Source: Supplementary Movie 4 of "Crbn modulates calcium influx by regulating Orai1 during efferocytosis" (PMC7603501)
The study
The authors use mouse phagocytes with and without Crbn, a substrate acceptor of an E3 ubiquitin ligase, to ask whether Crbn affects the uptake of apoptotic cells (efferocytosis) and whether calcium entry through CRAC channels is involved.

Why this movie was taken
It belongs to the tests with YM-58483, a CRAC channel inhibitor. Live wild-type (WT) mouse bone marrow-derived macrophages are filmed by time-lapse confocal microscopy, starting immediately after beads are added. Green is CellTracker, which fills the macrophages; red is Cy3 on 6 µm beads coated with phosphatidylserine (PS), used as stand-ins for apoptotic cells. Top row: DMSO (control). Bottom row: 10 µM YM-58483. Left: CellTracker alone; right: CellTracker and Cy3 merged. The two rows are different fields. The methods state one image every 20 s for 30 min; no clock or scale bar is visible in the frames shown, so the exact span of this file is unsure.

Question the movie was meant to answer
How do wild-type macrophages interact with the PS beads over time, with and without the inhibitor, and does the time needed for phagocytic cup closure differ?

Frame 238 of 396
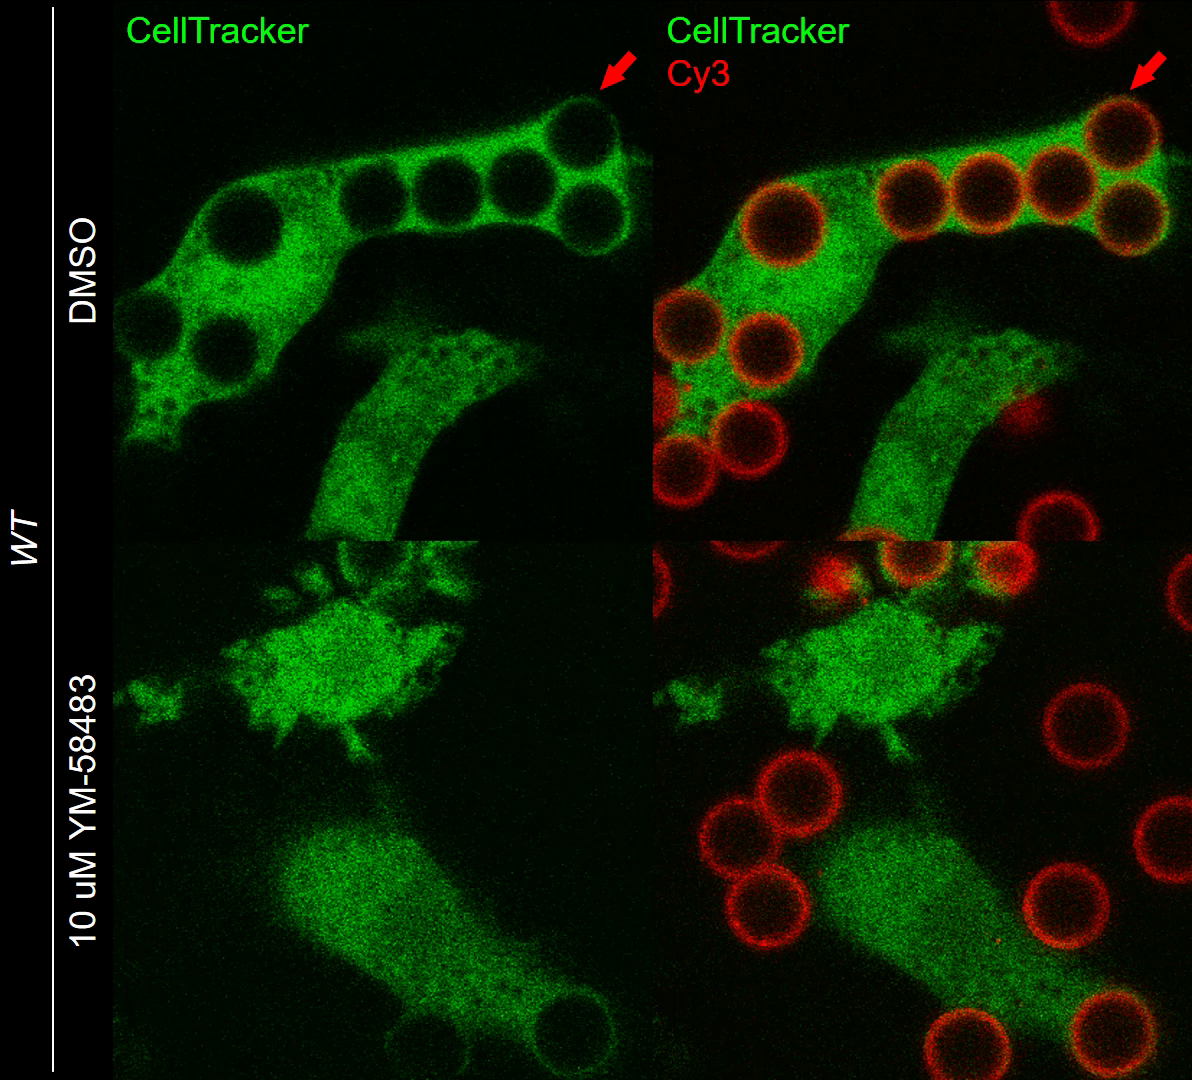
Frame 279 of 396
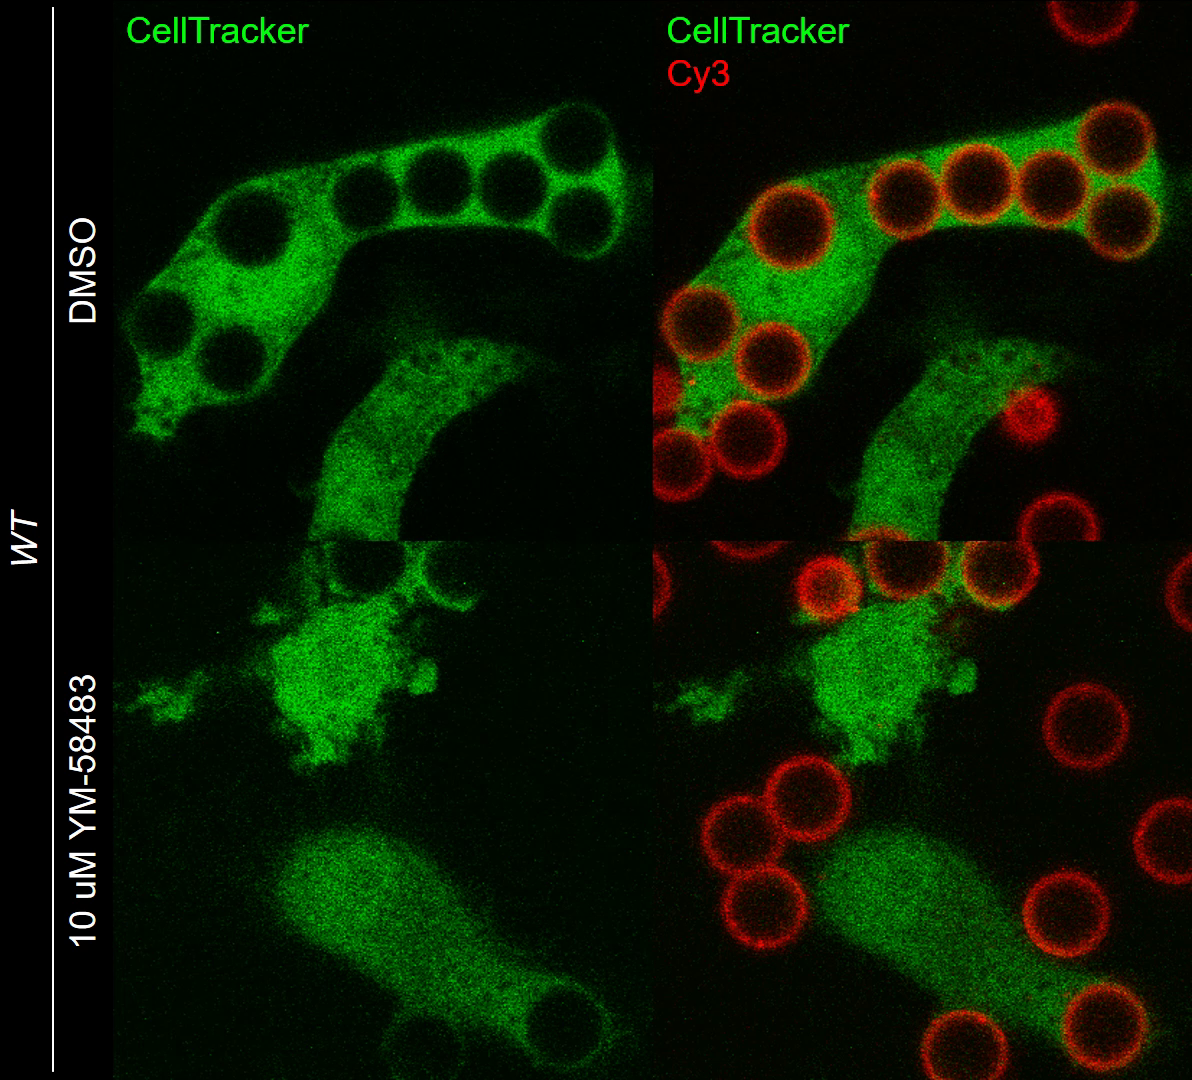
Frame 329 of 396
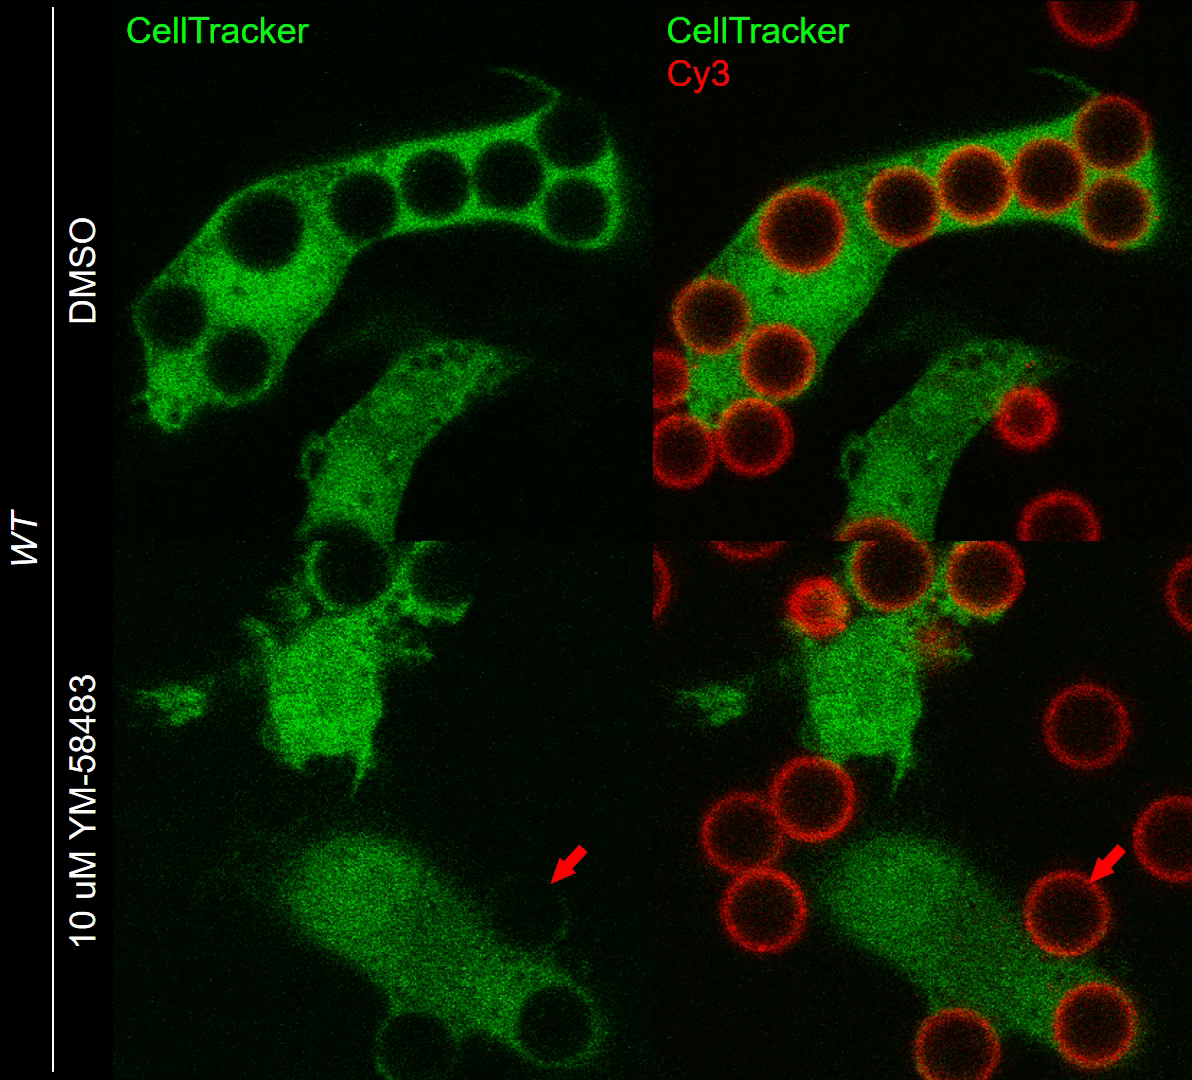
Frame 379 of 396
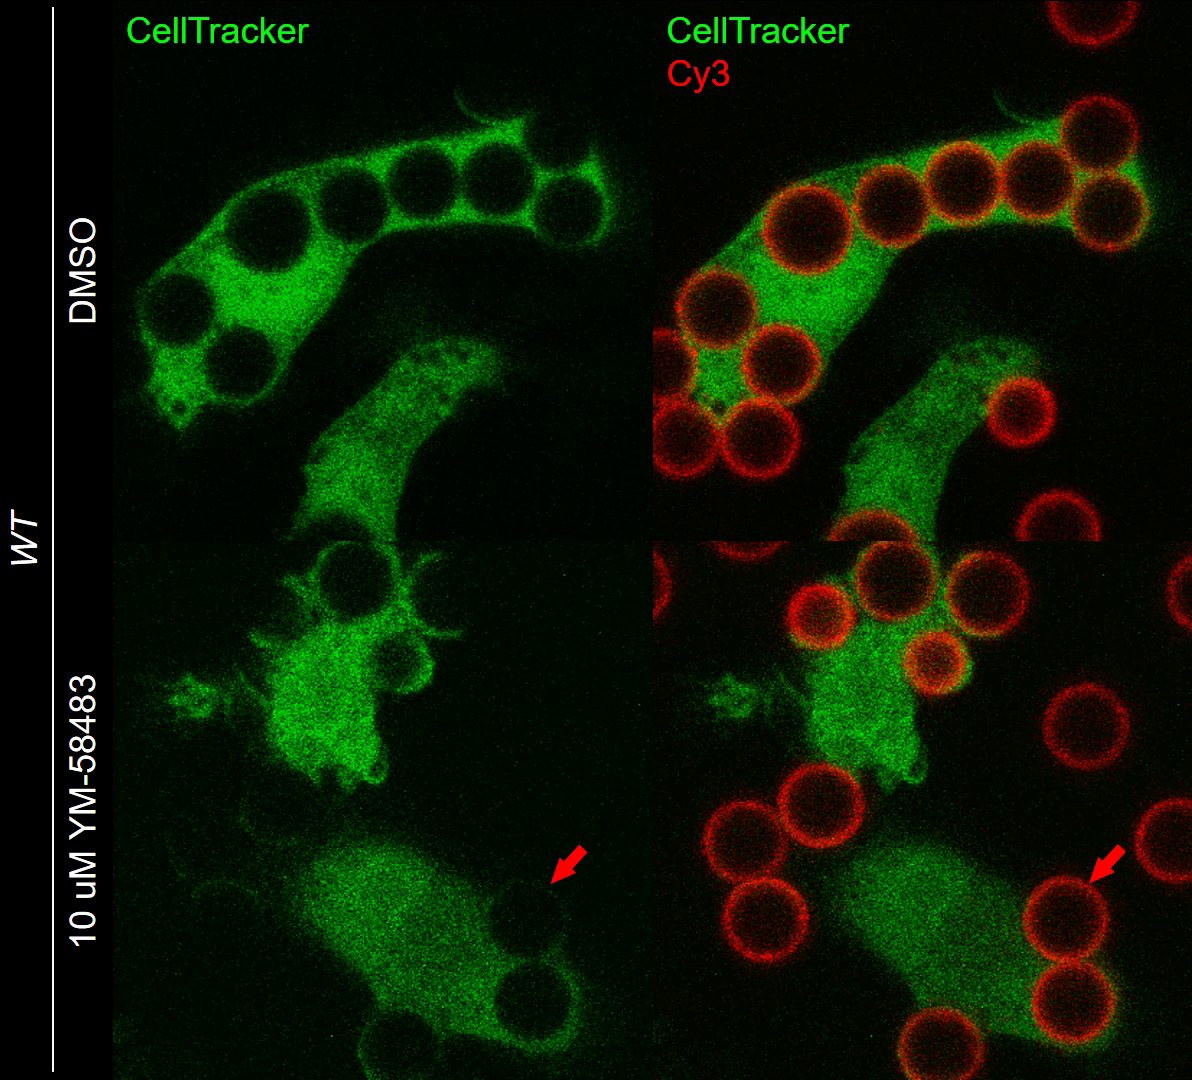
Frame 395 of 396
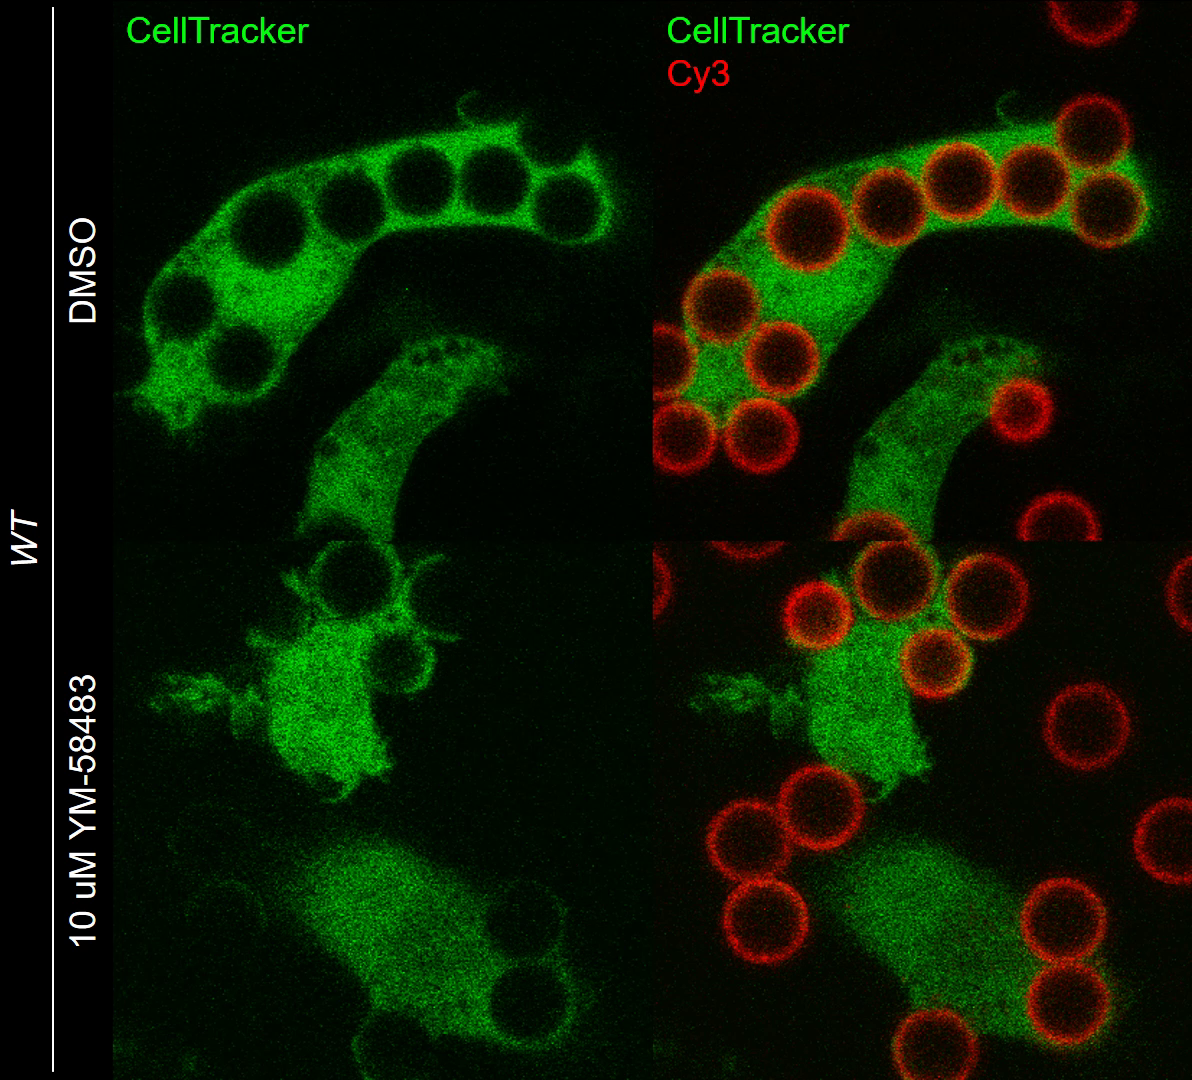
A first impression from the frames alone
A cup that looked complete reopens after the authors stopped marking it. Seen: the fifth bead carries a continuous thin CellTracker rim for a long stretch and its arrow is gone by frame 248. From about frame 316 the outer rim breaks, a fine process rises from the cup lip, and the gap widens to the end. The bead stays sharp and the neighbouring beads stay enclosed, which argues against a simple focal shift. Inference: the rim was an unsealed cup that retracted, so a closed ring in one plane can overstate closure. The same cell already holds about seven other beads, so a limit on membrane or tension is possible. Late failure of an almost complete cup in an uninhibited cell is not what the background leads one to expect.

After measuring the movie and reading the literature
Macrophage wraps a bead, then unwraps it
In one optical slice, a macrophage seemed to have fully wrapped the last bead in a row, then drew its covering back over several minutes and left about 40% of the bead's outline bare; whether the bead had ever been sealed inside was not tested.

Missing first: no z-stack or outside-access label exists for this cell, so sealing was never tested. The supporting Movie 2 case was judged by eye, because no tool calls remained to measure it.

Phagocytosis of a bead ends when the cup rim meets and seals. Here the last bead of a row held by a DMSO-treated wild-type macrophage appears to reach that point in one optical slice and then goes back. This is one of four chain beads measured.

The observation is real. The uncovered part of the outline falls from about half to 0-1% at frames 265-297. It reopens from frame 301, earlier than the first reader said: 26% by 315, a brief return to 8-10% at 320-324, then 40% at the end. The lip lifts into a curved process that moves back along the cell. The three neighbouring beads stay enclosed, and the bead is not pushed out in plane.

Depth is the main caution. As the gap opens, this bead's outline grows from 34 to 36.6 pixels, more than its neighbours', so it shifted in depth relative to them; thin walls also vary about twofold. Later, the bead's radius returns to its covered value while the gap stays 36-40%, but bead 4's thin wall is then brighter than just before opening. Matched on bead 4, frame 251 has a 3% gap and frame 392 a 40% gap. A focal shift alone is unlikely, not excluded.

Repeats are few. In Movie 2, two beads of one untreated wild-type cell lose a ring while staying in place by DIC, though one neighbour's focus changes late. In Movies 3-5, 27 of 29 ringed outlines did not fall below 75% cover; the two that did are ambiguous.

The best explanation is an unsealed cup whose lip retracted (about 70%). Unsealed is inferred; the cause is untested. A heavily loaded Movie 5 cell without large reopening speaks against a simple membrane limit.

The paper does not discuss this in the passages read, but Fig. 3f pictures it: at 24:00 and 28:00 the unmarked bead has a bare red outer edge. One measured bead cannot show that the reported closure times are wrong.

Late abandonment is known. Soft IgG particles can pop out, and that paper suggests late cups can pass for full uptake in 2D (PMC8585483). What is left as new is slow peeling from a PS bead that stays attached. A z-stack with a late-added impermeant label would decide it.

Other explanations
1. Depth shift or tilt brings an always-open part of the cup into the plane: about 22%. For: the terminal bead's radius rises relative to its neighbours during frames 305-351, thin walls change with depth, and depth matching is imperfect. Against: the gap stays 35-40% when radius returns to 34.2-34.6; at equal bead 4 radius and wall brightness the gap is 3% (frame 251) and 40% (frame 392); the lip visibly moves. In this case too, the ring would have overstated closure in 3D.
2. A sealed phagosome reopened by fusing with the surface: about 6%. For: continuous ring in plane. Against: slow, graded lip withdrawal. Not excluded without a sealing probe.
3. The rim was a sheet from elsewhere laid over the bead and lifted: about 2%. For: faint processes near the bead at 238-248. Against: the rim is continuous with the same cell on both sides.
4. Bleaching, display scaling or splicing: no support.

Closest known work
Nearest: PMC8585483 (opened at passages), lattice light-sheet study of RAW macrophages with IgG-coated deformable particles. Same: engulfment can be abandoned late, and the authors suggest that late incomplete cups may be mistaken for internalised particles in lower-resolution 2D imaging. Differs: sudden squeeze-driven 'popping' (~24% of events at 1.4 kPa, popping ~1% at 6.5 kPa). Left as new: slow lip peeling from a PS bead that stays attached, after a full in-plane ring. PMC13061334 (opened at passages): a model where membrane tension stalls engulfment; it says reversible binding could allow transient cup retraction. Theory only. PMC5380344 (opened at passages): Rac1/RhoA balance and appetite for apoptotic cells; no reopening in the passages read. PMC13142426 (not opened, abstract opening only): Myo1e/f and cup closure on IgG beads.

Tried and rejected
Bleaching and display change. In-plane bead expulsion. Pure focus drift: weakened, not excluded. Automated survey of Movies 3-5: 27 of 29 ringed outlines stay covered, no clean large repeat. Load as cause: not tested, and the Movie 5 cell speaks against a simple form. Not done: rim measurement in Movie 2, because the tool calls were used up.

